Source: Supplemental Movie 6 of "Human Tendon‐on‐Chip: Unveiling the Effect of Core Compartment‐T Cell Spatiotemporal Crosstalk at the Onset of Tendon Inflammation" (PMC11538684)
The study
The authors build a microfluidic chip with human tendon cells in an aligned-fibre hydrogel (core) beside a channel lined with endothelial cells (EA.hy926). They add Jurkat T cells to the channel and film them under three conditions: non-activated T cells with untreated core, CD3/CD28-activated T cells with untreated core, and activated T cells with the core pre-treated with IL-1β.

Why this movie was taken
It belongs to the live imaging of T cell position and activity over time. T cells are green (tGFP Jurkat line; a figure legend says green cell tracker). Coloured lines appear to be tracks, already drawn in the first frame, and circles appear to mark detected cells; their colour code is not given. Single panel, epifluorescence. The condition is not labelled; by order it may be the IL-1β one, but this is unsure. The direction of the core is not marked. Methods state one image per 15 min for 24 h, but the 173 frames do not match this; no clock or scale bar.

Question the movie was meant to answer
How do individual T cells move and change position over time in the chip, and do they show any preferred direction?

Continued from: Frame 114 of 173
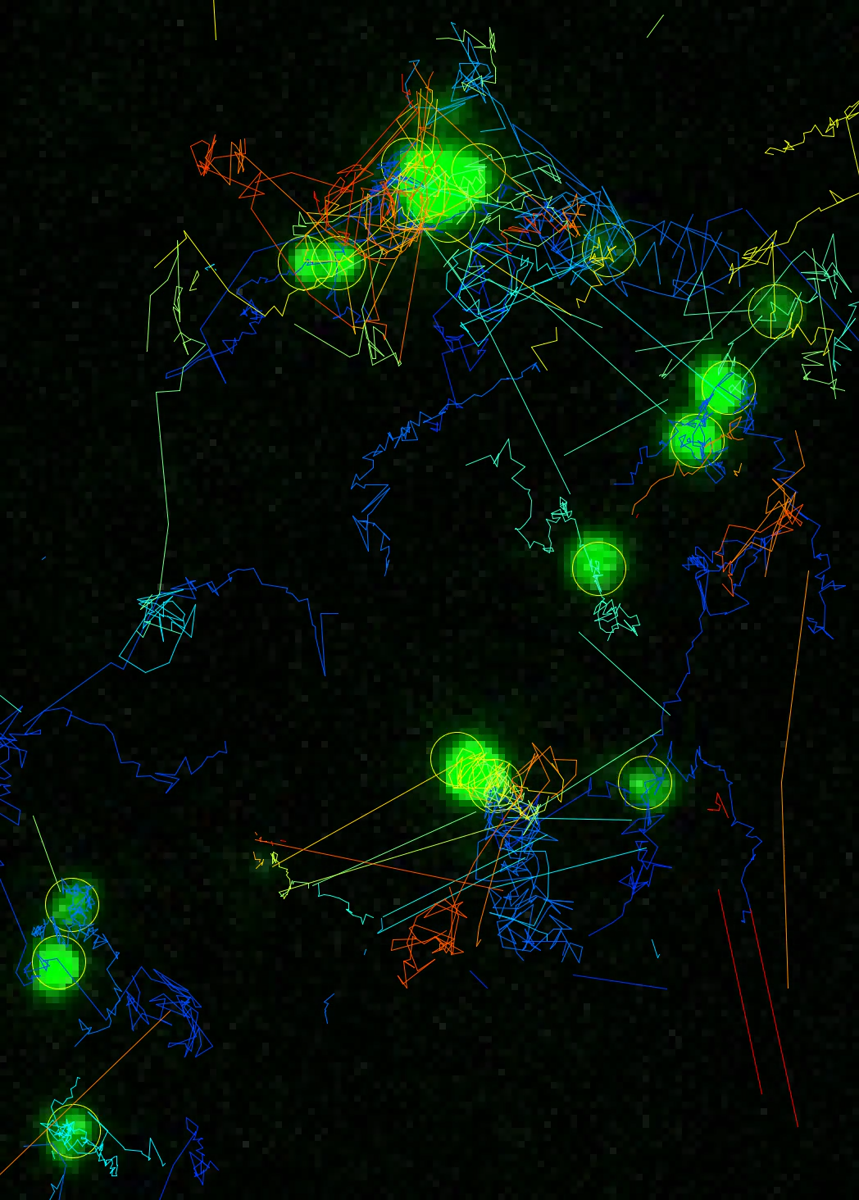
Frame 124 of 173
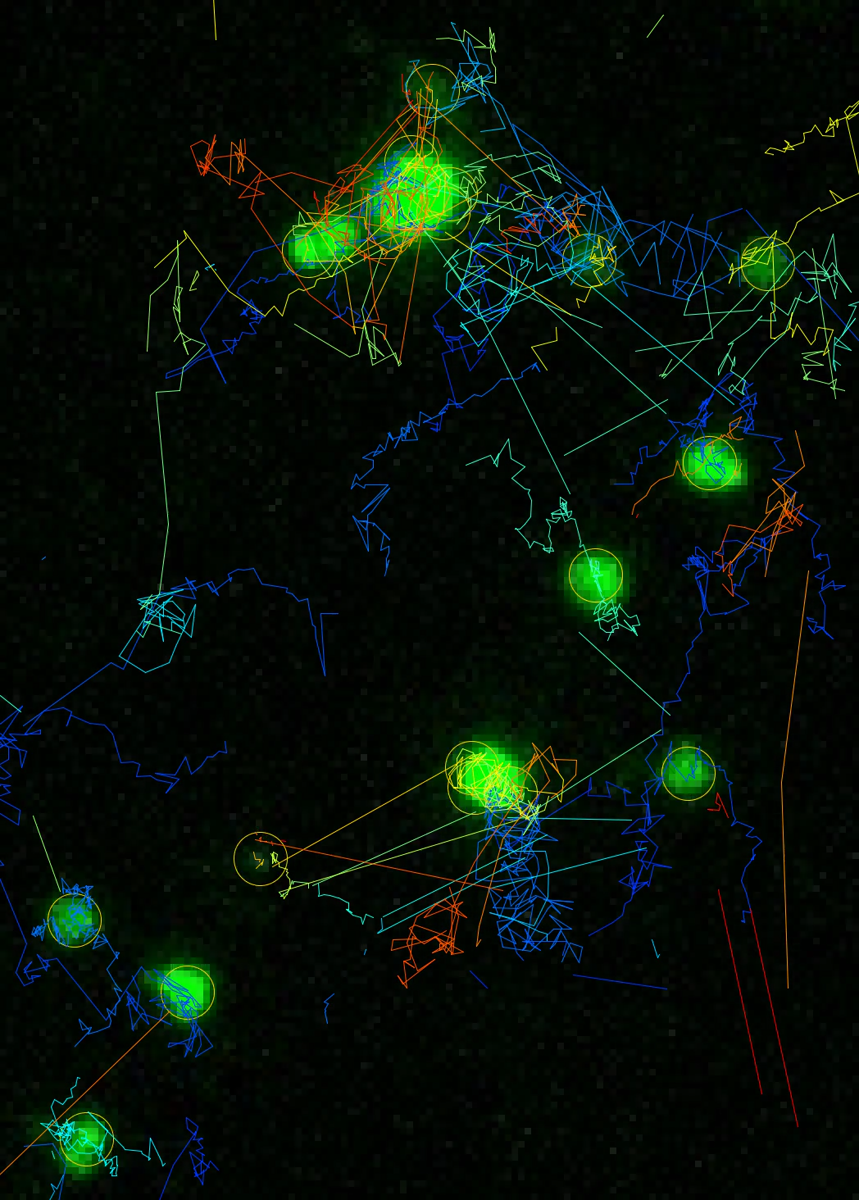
The T cells are sorting into a contact that tightens and others that fail. The two bright cells near the right margin separate almost at once, so my note that some contacts hold no longer applies to them. The upper one accelerates up and outward, lengthens along its path, and is gone a couple of frames later. Elongation fits polarised crawling, but fluid could have carried it off; whether it left the field or the focal plane is unresolved. Its former partner only shifts slightly, but now carries a smaller second lobe without extra signal, so that lobe is more likely part of the same cell, or a division, than an added neighbour.

At the left edge, the bright cell leaves the dim one in quick inward steps broken by a pause. The dim cell stays put, so a general current is unlikely; intermittent grip and release would explain the rhythm.

The two-lobed cell beside the clump stays joined and tilts toward it as the clump moves over and rounds up, nearly closing the gap. Adhesion or a local cue could bring them together, but so could chance. Elsewhere the dim central cell stops climbing and the former persistent descender wanders sideways, so headings remain mixed.

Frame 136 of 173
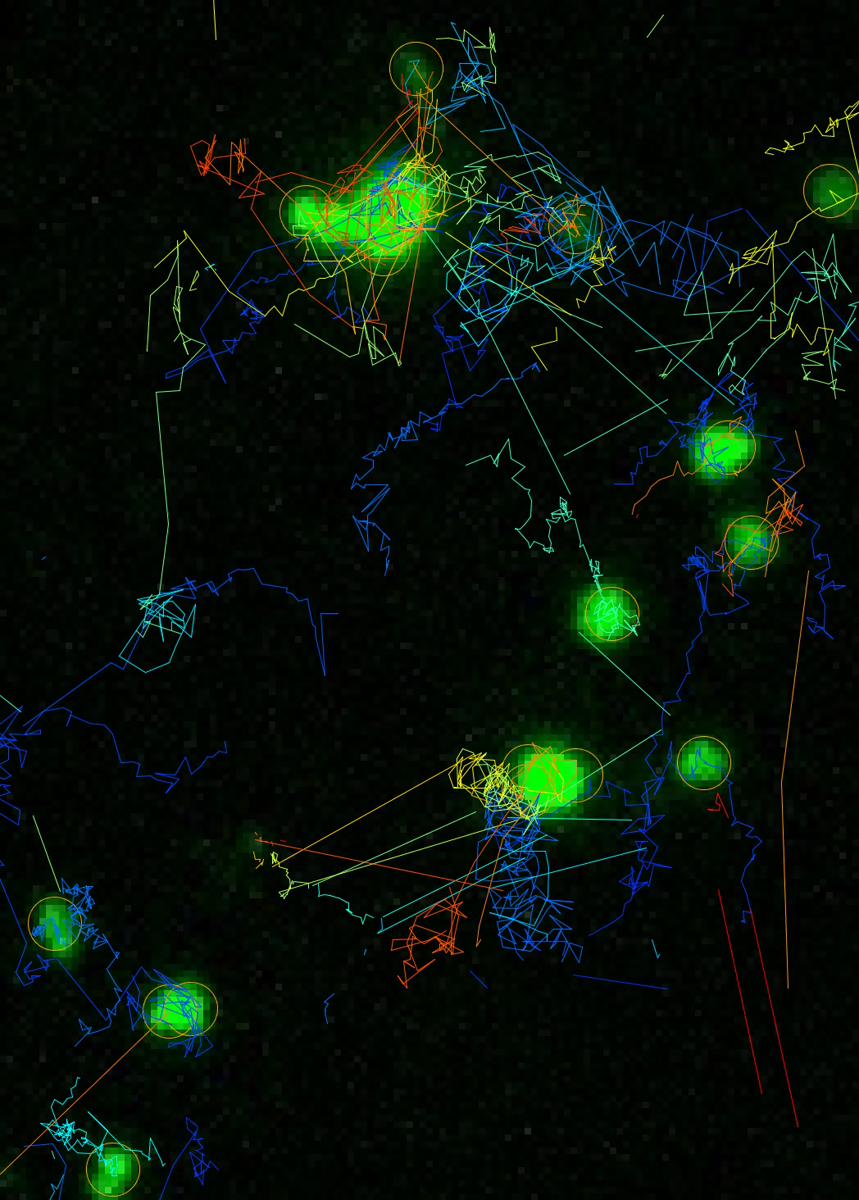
A new T cell enters the group quickly and then slows beside resident cells, as a loosely held cell carried by fluid might when it regains a grip. It appears low on the right, climbs about four cell diameters in each of two successive frames, then drops back about one diameter and lingers just below the bright right-hand cell. Nearby cells make only small moves, so stage drift is unlikely. Its path follows a long straight track segment, so that link too probably records real travel.

The two-lobed cell beside the clump closes its remaining gap until the signals join, and it stays against the clump, apart from one brief loosening, while its axis keeps swinging. This suggests it is adhering to the clump, though overlap at different depths remains possible.

The oval mass creeps steadily sideways by about one diameter and rounds up. The dim right-margin cell reverses outward and climbs, the cell released from the clump descends, and the lower-left bright cell dips and returns, so there is still no shared heading.

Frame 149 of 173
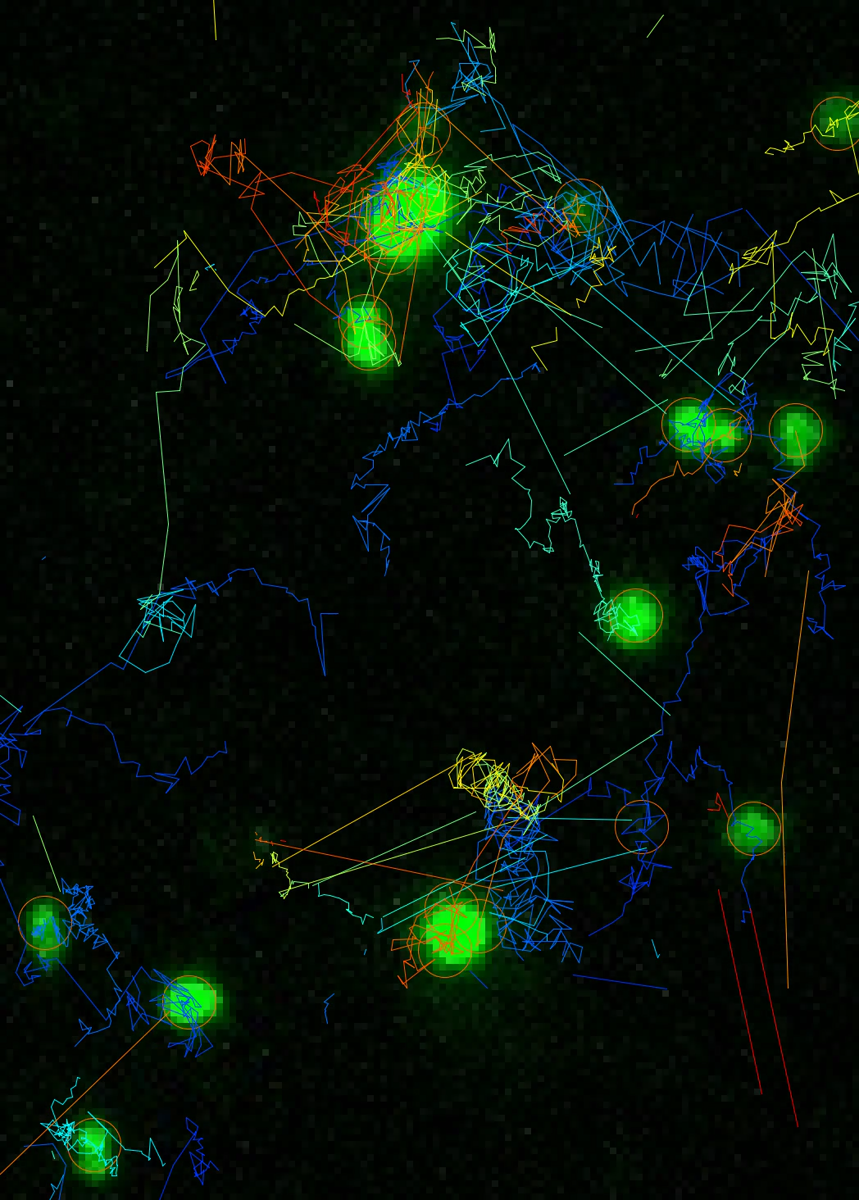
The T cell clusters are moving as whole units while their grip on other cells or the substrate gives way. The two-lobed cell swings abruptly from the clump's side to just below it, leaving a gap of about one cell diameter, and then stays there, only tilting and wobbling. I was therefore wrong that it was adhering firmly to the clump: the bond between its two lobes outlasted its contact with the clump. The oval mass holds its place for most of the interval, rising slightly, then drops obliquely by about three and a half cell diameters over two frames, still compact. Weak anchorage followed by a push from fluid fits both jumps better than coordinated crawling, though nearby cells hardly move, so any flow must be local.

The newcomer near the right margin climbs, slips back once, then rises beside the bright cell, whose two touching lobes are now clearly resolved. The former persistent descender resumes its descent in small outward steps, probably crawling, while the lower-left bright cell dips and returns again. Headings remain mixed.

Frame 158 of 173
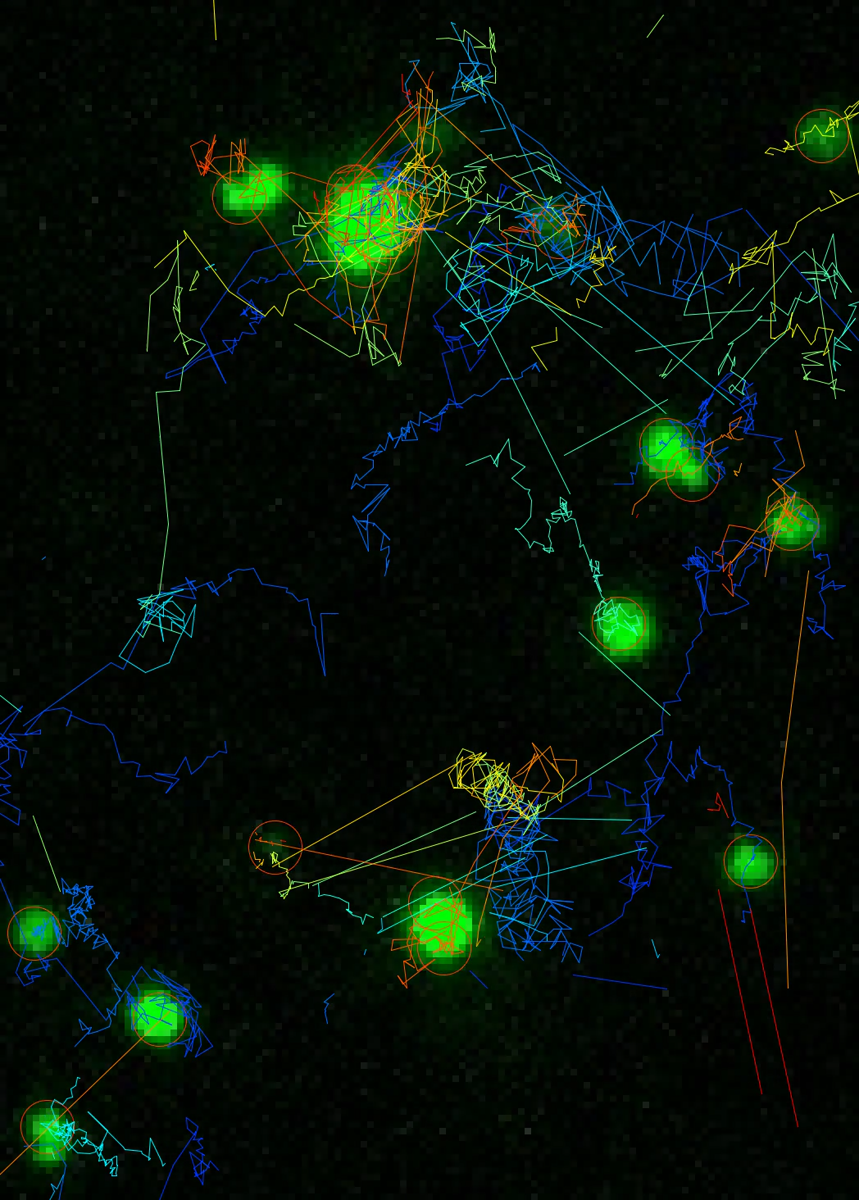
The two-lobed T cell swings around the clump as if something still connects them. It hangs below the clump at first, then passes the clump's flank and ends on its far upper side within a few frames, still joined while its axis turns. The gap varies between about half and just over one cell diameter even as the clump creeps sideways. A membrane tether, known from T cells elsewhere, or an unlabelled endothelial cell could hold them, though a local eddy could also carry the two-lobed cell. My statement that it had lost contact with the clump may therefore be too strong.

The newcomer abruptly drops from beside the right-hand two-lobed cell by more than a diameter, then stays put, which again fits weak grip giving way and re-forming. The two lobes of its neighbour remain touching as their axis tilts.

Nearly all cells now share a leftward component, from barely detectable to about half a diameter or more. A faint, nearly stationary spot in the same field does not share it, which argues against stage drift. The unequal steps and the descender's continued downward path mean this is not established guidance.

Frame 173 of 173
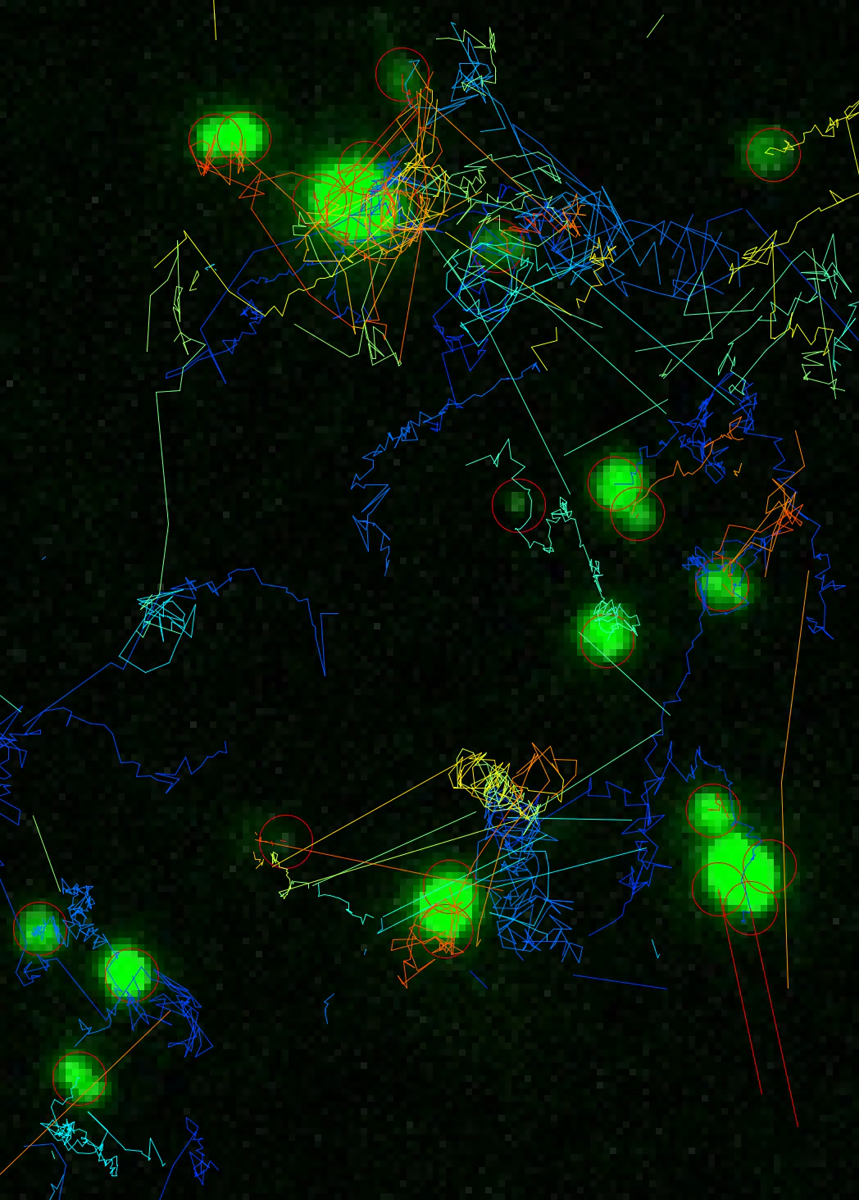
The T cells end the movie as they behaved throughout, crawling locally with occasional abrupt displacements. The long-term descender steps down, then a similar cell appears about two and a half diameters higher within two frames, probably the same one after losing its grip; a separate short track starts there, so identity is inferred. In the last two frames a large, bright mass enters: it shows low in the field, and one frame later a matching mass lies about five cell diameters higher, against the descender. That is too sudden for growth or division. It is probably a T cell cluster carried in by fluid.

The two-lobed cells beside the clump, near the right margin and at the lowest left all stay joined, outlasting most contacts between separate cells. The newcomer slides inward about a diameter, then creeps downward, while the oval mass wanders out and back. The lowest left cell climbs inward in small steps, as a polarised crawler would, opposing the recent leftward shift.

Across the movie, directional biases come and go, and no single heading is shared by all cells. The clump, however, ends about eight cell diameters from its start, mostly sideways. With the core unmarked, recruitment toward it cannot be judged.

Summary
Jurkat T cells in this tendon-on-chip move in two ways: slow, stop-and-go crawling, probably driven by actin and intermittent adhesion, and sudden jumps that look more like loosely held cells being carried by fluid. A typical step is about 0.15 cell diameters per frame and nine in ten are under half a diameter, while the jumps reach two to five diameters in one frame. Only frame numbers give time.

Early on (frames 1–6), most T cells come into focus, then crawl independently (13–34). One cell joins the large clump (41) and leaves it (49). Fast relocations follow: one by a cell that leaves the oval mass (58), another by the middle-left cell, a single cell with a dark centre (65–70). Slower crawling returns (80–91). At 99 the middle-left cell very probably leaves over the upper edge, and the upper-left cell beside it pinches into two lobes, probably dividing. That two-lobed cell moves to the clump (114–136), swings around it (136–158) and is still joined at 173. A large, bright mass arrives just before the end, probably a cluster carried in.

The endothelium, tendon core, adhesion molecules and chemokines are unseen, so their roles here are inferred from other work. For example, tendon cells given IL-1β make T cell-attracting chemokines, and fluid conditioned by them draws T cells through a membrane (PMC8292554).

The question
Partly answered. Individual movement is clear: T cells pause, turn, reverse, meet and separate (frames 13–34, 41–49, 80–91), with occasional jumps (58, 65–70, 99, 129–131, 147–149).

No heading is shared by all cells. Most cells drift upward together by roughly one and a half cell diameters between frames 13 and 49, and this stops afterwards. The large clump shifts about eight diameters, mostly toward the left side, and several cells also end up that way. The cell released from the clump (70–173) goes down and the opposite way, so uniform drift cannot explain everything. A faint, nearly stationary spot rules out stage drift as the cause of the leftward shift after 149. Among the jumps followed here, those longer than about two and a half diameters per frame point toward the same upper edge, while downward ones are shorter. This suggests brief pulses of flow along one direction, not guided crawling.

In two companion films, Movies 4 and 5, the typical step is about the same, so crawling speed gives no sign of a stronger response here. The conditions are unlabelled and there is one film of each. The unmarked core also means recruitment cannot be judged. Crowded or faint cells, and ring-shaped cells detected twice, make some tracks unreliable.

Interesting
1. *Some single T cells become two-lobed and stay joined.* The upper-left cell (from about 99), the lowest left cell (from about 88) and the right-hand bright cell (from about 117) each form two lobes without gaining total signal, whereas a real contact between two cells raised it clearly. Most contacts between separate cells break quickly, yet these lobes last to the end. Division with daughters still linked is the likeliest cause for the evenly lobed upper-left cell; lasting shape change is possible, especially for the unequal right-hand one. Confidence is good that the upper-left pair comes from one cell, moderate for division. A DNA or tubulin label would test it.

2. *The clump travels, and a two-lobed cell swings around it.* The clump's long displacement could be collective crawling, a local cue or slow flow; a tether or an endothelial cell might hold the neighbour. The displacement is clear, the mechanism a guess. Confocal imaging with membrane and endothelial labels, fixed reference beads and actin inhibition would separate these.

3. *Crawling alternates with abrupt jumps, the longest in one direction.* Weak anchorage may let local fluid move T cells between bouts of grip. Confidence is moderate, since some jumps could be fast crawling or mistaken identity, and they are few. Faster imaging with flow-tracer beads, with and without actin or integrin inhibition, would test this.

